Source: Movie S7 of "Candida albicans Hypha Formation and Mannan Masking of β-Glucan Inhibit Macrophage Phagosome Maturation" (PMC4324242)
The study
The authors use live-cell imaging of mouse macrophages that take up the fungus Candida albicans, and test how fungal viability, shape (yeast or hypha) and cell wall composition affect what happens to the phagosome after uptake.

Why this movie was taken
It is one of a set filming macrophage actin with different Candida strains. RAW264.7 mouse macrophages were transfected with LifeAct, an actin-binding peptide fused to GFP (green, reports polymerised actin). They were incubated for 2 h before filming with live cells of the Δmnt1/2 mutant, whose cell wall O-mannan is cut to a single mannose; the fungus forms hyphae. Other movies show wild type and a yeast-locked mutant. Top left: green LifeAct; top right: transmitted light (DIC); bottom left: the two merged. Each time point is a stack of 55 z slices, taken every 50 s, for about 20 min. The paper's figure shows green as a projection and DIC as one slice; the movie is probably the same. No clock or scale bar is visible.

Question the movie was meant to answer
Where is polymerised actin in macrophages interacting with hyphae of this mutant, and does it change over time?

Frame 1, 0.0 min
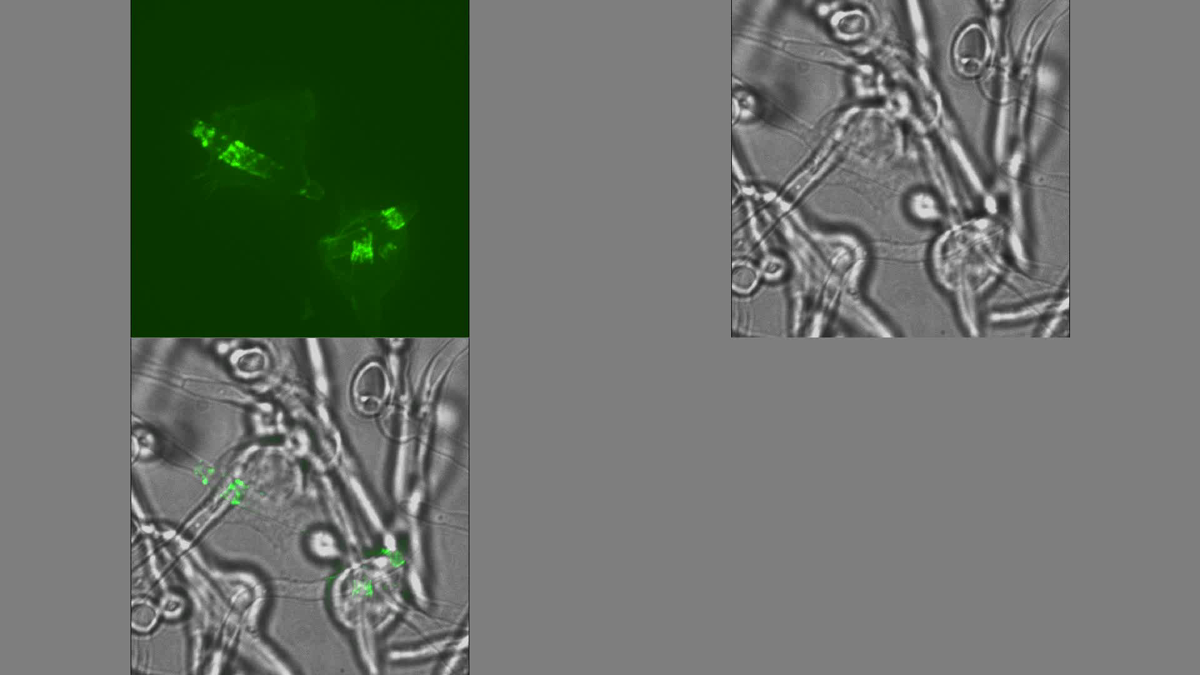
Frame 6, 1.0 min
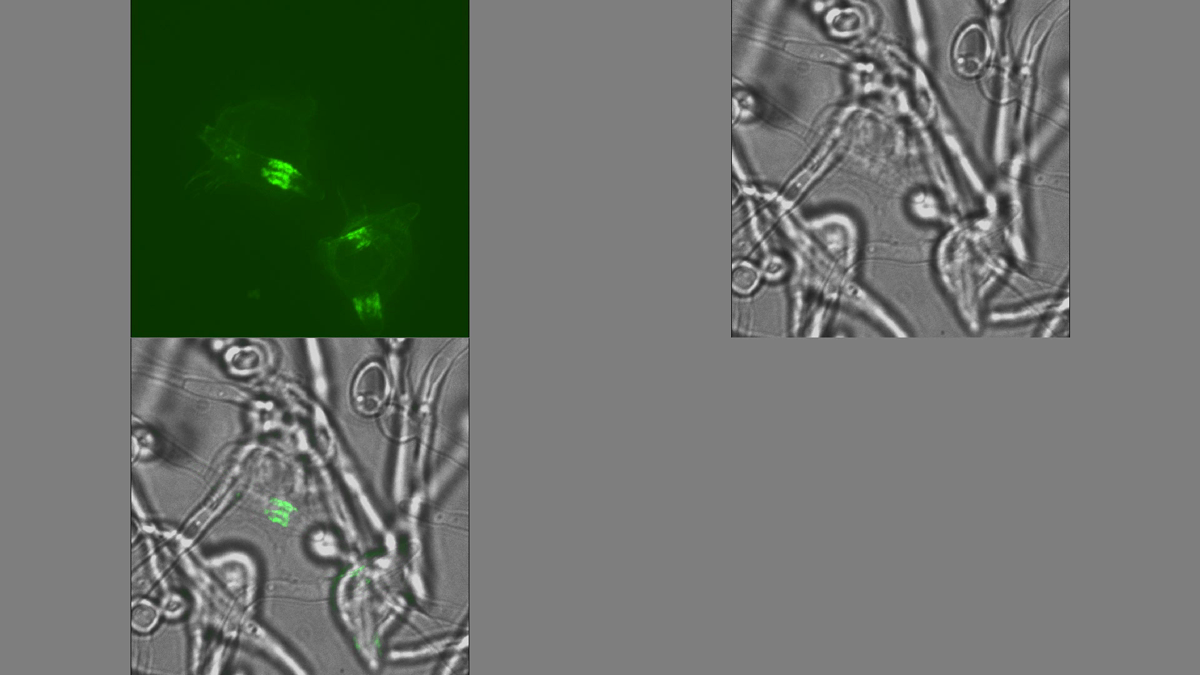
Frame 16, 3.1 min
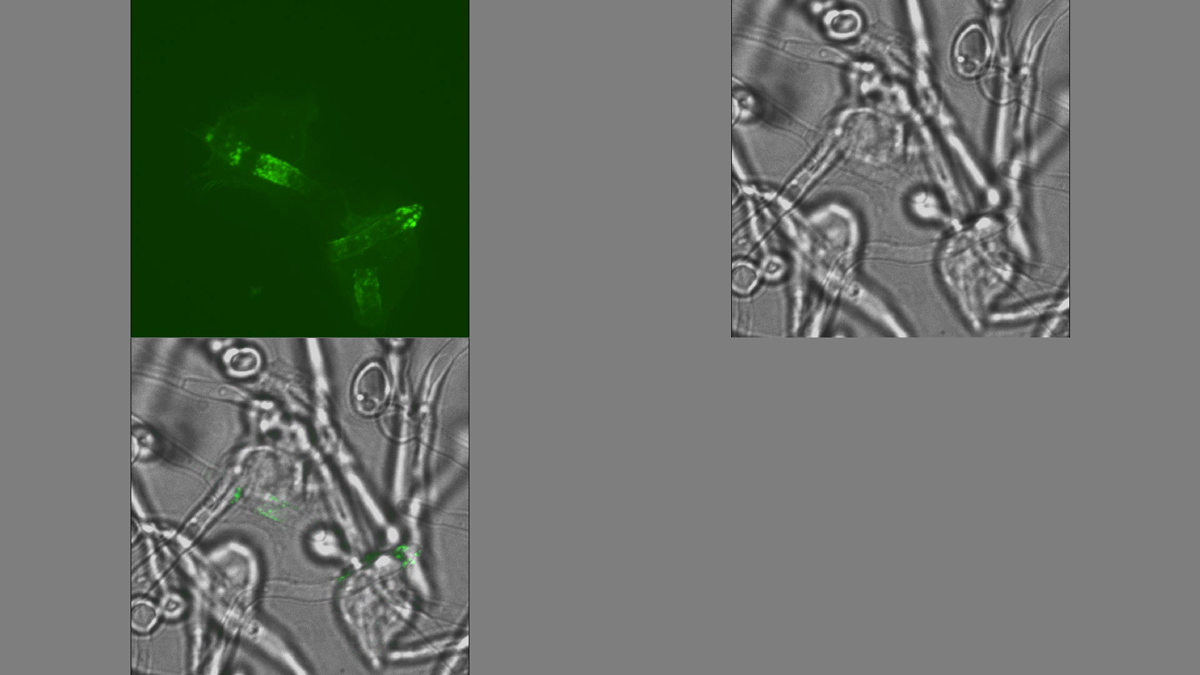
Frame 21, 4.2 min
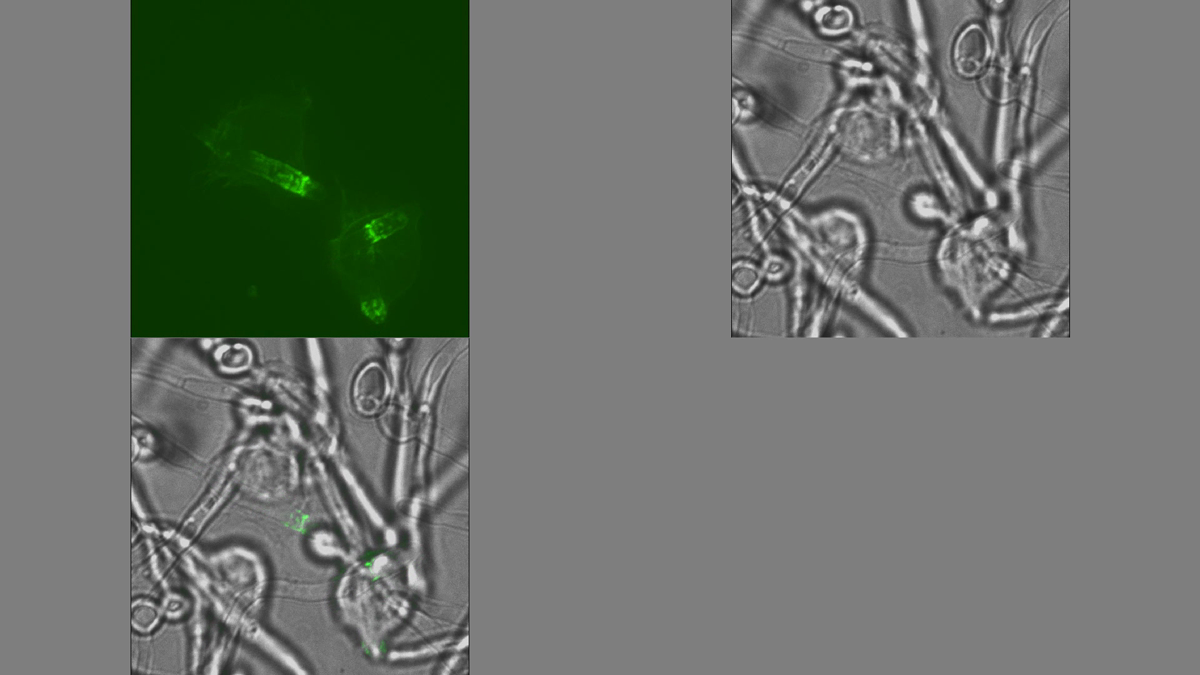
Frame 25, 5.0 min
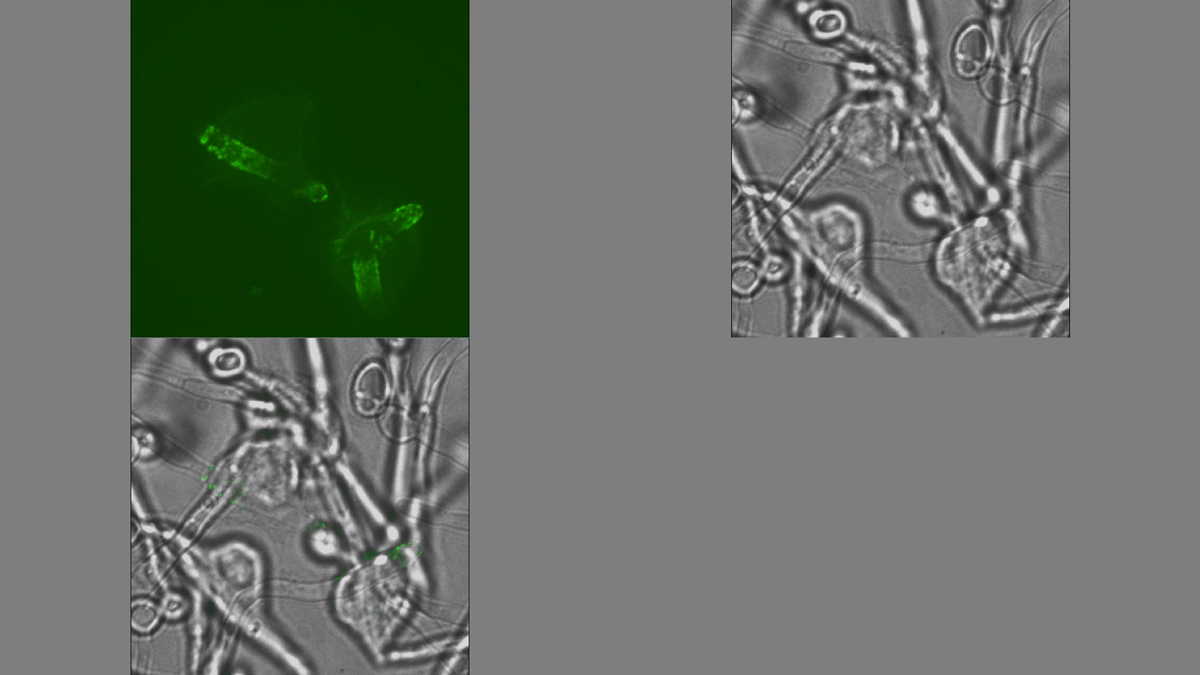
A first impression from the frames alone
Repeated actin bands give way to one that stalls, leaving stationary cuffs at both ends. Seen: signal starts near the entry site and lies farther along the axis in the next one or two stacks in several rounds (0.0-2.1, 3.1-5.0 and 5.0-7.1 min), with a sharp transverse front at 4.2 and 8.5 min. The last clump (10.0-12.5 min) moves inward more slowly, shrinks by 13.1 to a small spot at roughly fixed depth, and is still faintly seen to about 16 min. Meanwhile actin stays at both margins. Inference: this looks like an excitable medium passing from propagating waves to pinned fronts. Wave failure could be the step by which a long-lived cuff forms around an over-long hypha. This could link the mobile actin here to the stable cuffs of the wild-type movie as two states of one system. The link is a guess.

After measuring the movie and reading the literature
Shifting actin bands give way to rings
Around one of three fungal filaments filmed in two mouse macrophages, actin bands that kept changing place died out while actin rings held for about ten minutes where the filament crosses the cell edge, but the rings came before the last band failed and the film is too slow to prove that the bands travelled.

What the data do not show comes first. This film cannot prove that actin bands travel inward: with one stack per 50 s, shuffling the order of stacks gives p = 0.06 to 0.41. The complete change to lasting end rings is seen on 1 of 3 hyphae, in 1 of 2 cells. The cause is untested.

What is seen is this. A macrophage wraps a hypha too long to swallow in a tube of membrane. In the upper cell, actin first appears as bands at changing places along that tube, and later only as rings where the hypha crosses the cell edge. The film holds 21 separate stacks. Early stacks hardly predict the next one (correlation 0.18), later ones do (0.87; p = 0.004), and this survives background removal. Entry actin turns from flickering to steady and brighter while the cell bleaches. Four rounds, assigned by eye, reach less and less far.

The reader's causal idea fails on order. The entry ring is present at stack 8, before the last band appears and fails. The exit ring shifts about 3 um as the margin draws back, and both rings are gone by the end. The retraction is a possible trigger, resting on one coincidence.

A duller explanation has gained ground. Before background removal, the pattern also becomes steadier on both hyphae of the lower cell, as bleaching or light damage would give. After removal the rise there is marginal on one and absent on the other, and neither forms a lasting pair of rings. A general decline cannot explain the brightening entry ring, but it may explain the slowing.

Wild-type movie S6 was sampled well enough to see movement: on one of two structures measured, the cuff's inner edge creeps inward and collapses six times, with forward bias beyond shuffled order (p = 0.0015). It does not show a significant switch from steady cuff to cycling (p = 0.12), so I withdraw the claim of two states in reverse order.

The authors already report 'peristaltic wave-like dynamics of cuffs', entry and exit actin and a 'rapidly changing pattern' for this mutant, and Fig. 5B pictures this cell before and after. Stable hyphal cuffs and stalled actin waves are in print; Heinsbroek 2009 could not be opened. What is left is one undescribed time course, worth faster, gentler imaging of many cells.

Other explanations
1. Unconnected local flashes, not travelling waves (about 30% for S7). For: no direction test is significant; several patches at once; lower-cell hyphae look like alternating bursts. Against: inward extension resolved in S6.

2. Margin retraction or hyphal exit makes new rings, with no arrested wave (about 40%, compatible with the best explanation). For: a rounded actin-lined cap in stacks 0-7 becomes two spots once the margin draws back. Against: hyphal tip not resolved in DIC; entry ring is up at stack 8 when the exit has barely moved; n = 1.

3. General decline from imaging (bleaching, light damage) slows all actin turnover (about 35%, raised after). For: raw profile correlation rises on all 3 hyphae of both S7 cells; cell-body signal halves; lower-cell total falls from 215 to 91; axis total from 5479 to 805. Against: entry ring brightens while interior actin vanishes; the rise is marginal or absent on the lower-cell hyphae once background is removed. Not excluded.

4. Drift, focus or splicing (under 5%): drift 1 px or less; green is a z projection.

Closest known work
Nearest: PMC4324242 (opened, source). Same: wave-like cuffs, entry and exit actin, this very cell in Fig. 5B. Left as new: only the change over time on one hypha, and that the rings precede the last band's failure.
PMC5897098 (opened by passages): LifeAct cuffs on C. albicans hyphae stable at least 90 min, tube base nearly free of F-actin. Same: neck cuff with bare interior, like the end state here. Differs: no preceding bands in the passages read; rings here last about 10 min.
PMC8053999 (opened by passages): dynamic actin rings around hyphae, particularly at septa; concerned with folding.
PMC3694848 (opened by passages): F-actin, BTK and Vav1 at hyphal cuffs.
PMC7616836 (opened by passages): 'stalled-wave' model. Same concept; Dictyostelium macropinocytosis.
PMC3022777 (opened by passages): actin arrests at a particle's neck for minutes, then the cup resumes; Dictyostelium, budded yeast.
PMC12111861 (opened by passages): review; travelling-to-standing actin waves in mast cells.
PMC8479871 (opened by passages): contact perimeter pins PIP3 waves in Dictyostelium.
PMC3005358 (Heinsbroek 2009, actin on formed C. albicans phagosomes): not in the open collection, unread and possibly closer.

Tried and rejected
- Inward direction in S7, by asymmetry and by slant: not significant.
- 'S6 is steady, then switches to cycling': stated in my first draft, withdrawn; change point p = 0.12, with collapses already at stacks 19 and 27.
- Repeat on the lower S7 hyphae: raw correlation rises on both, marginal on A and absent on B after background removal, no lasting pair of rings; 0 of 2 counted.
- Bleaching alone: rejected for the entry ring's rise, not for the general slowing.
- Drift or splicing: rejected.
- Rings as residue of the failed last band: rejected on order.
- S6 lower tube: steady, no change point either way (p = 0.15 rise, 0.12 fall).
- Nine literature searches: no report found of this change on a hypha.
- Not testable here: faster sampling, perturbation of Arp2/3, formins or PI3K, many cells.

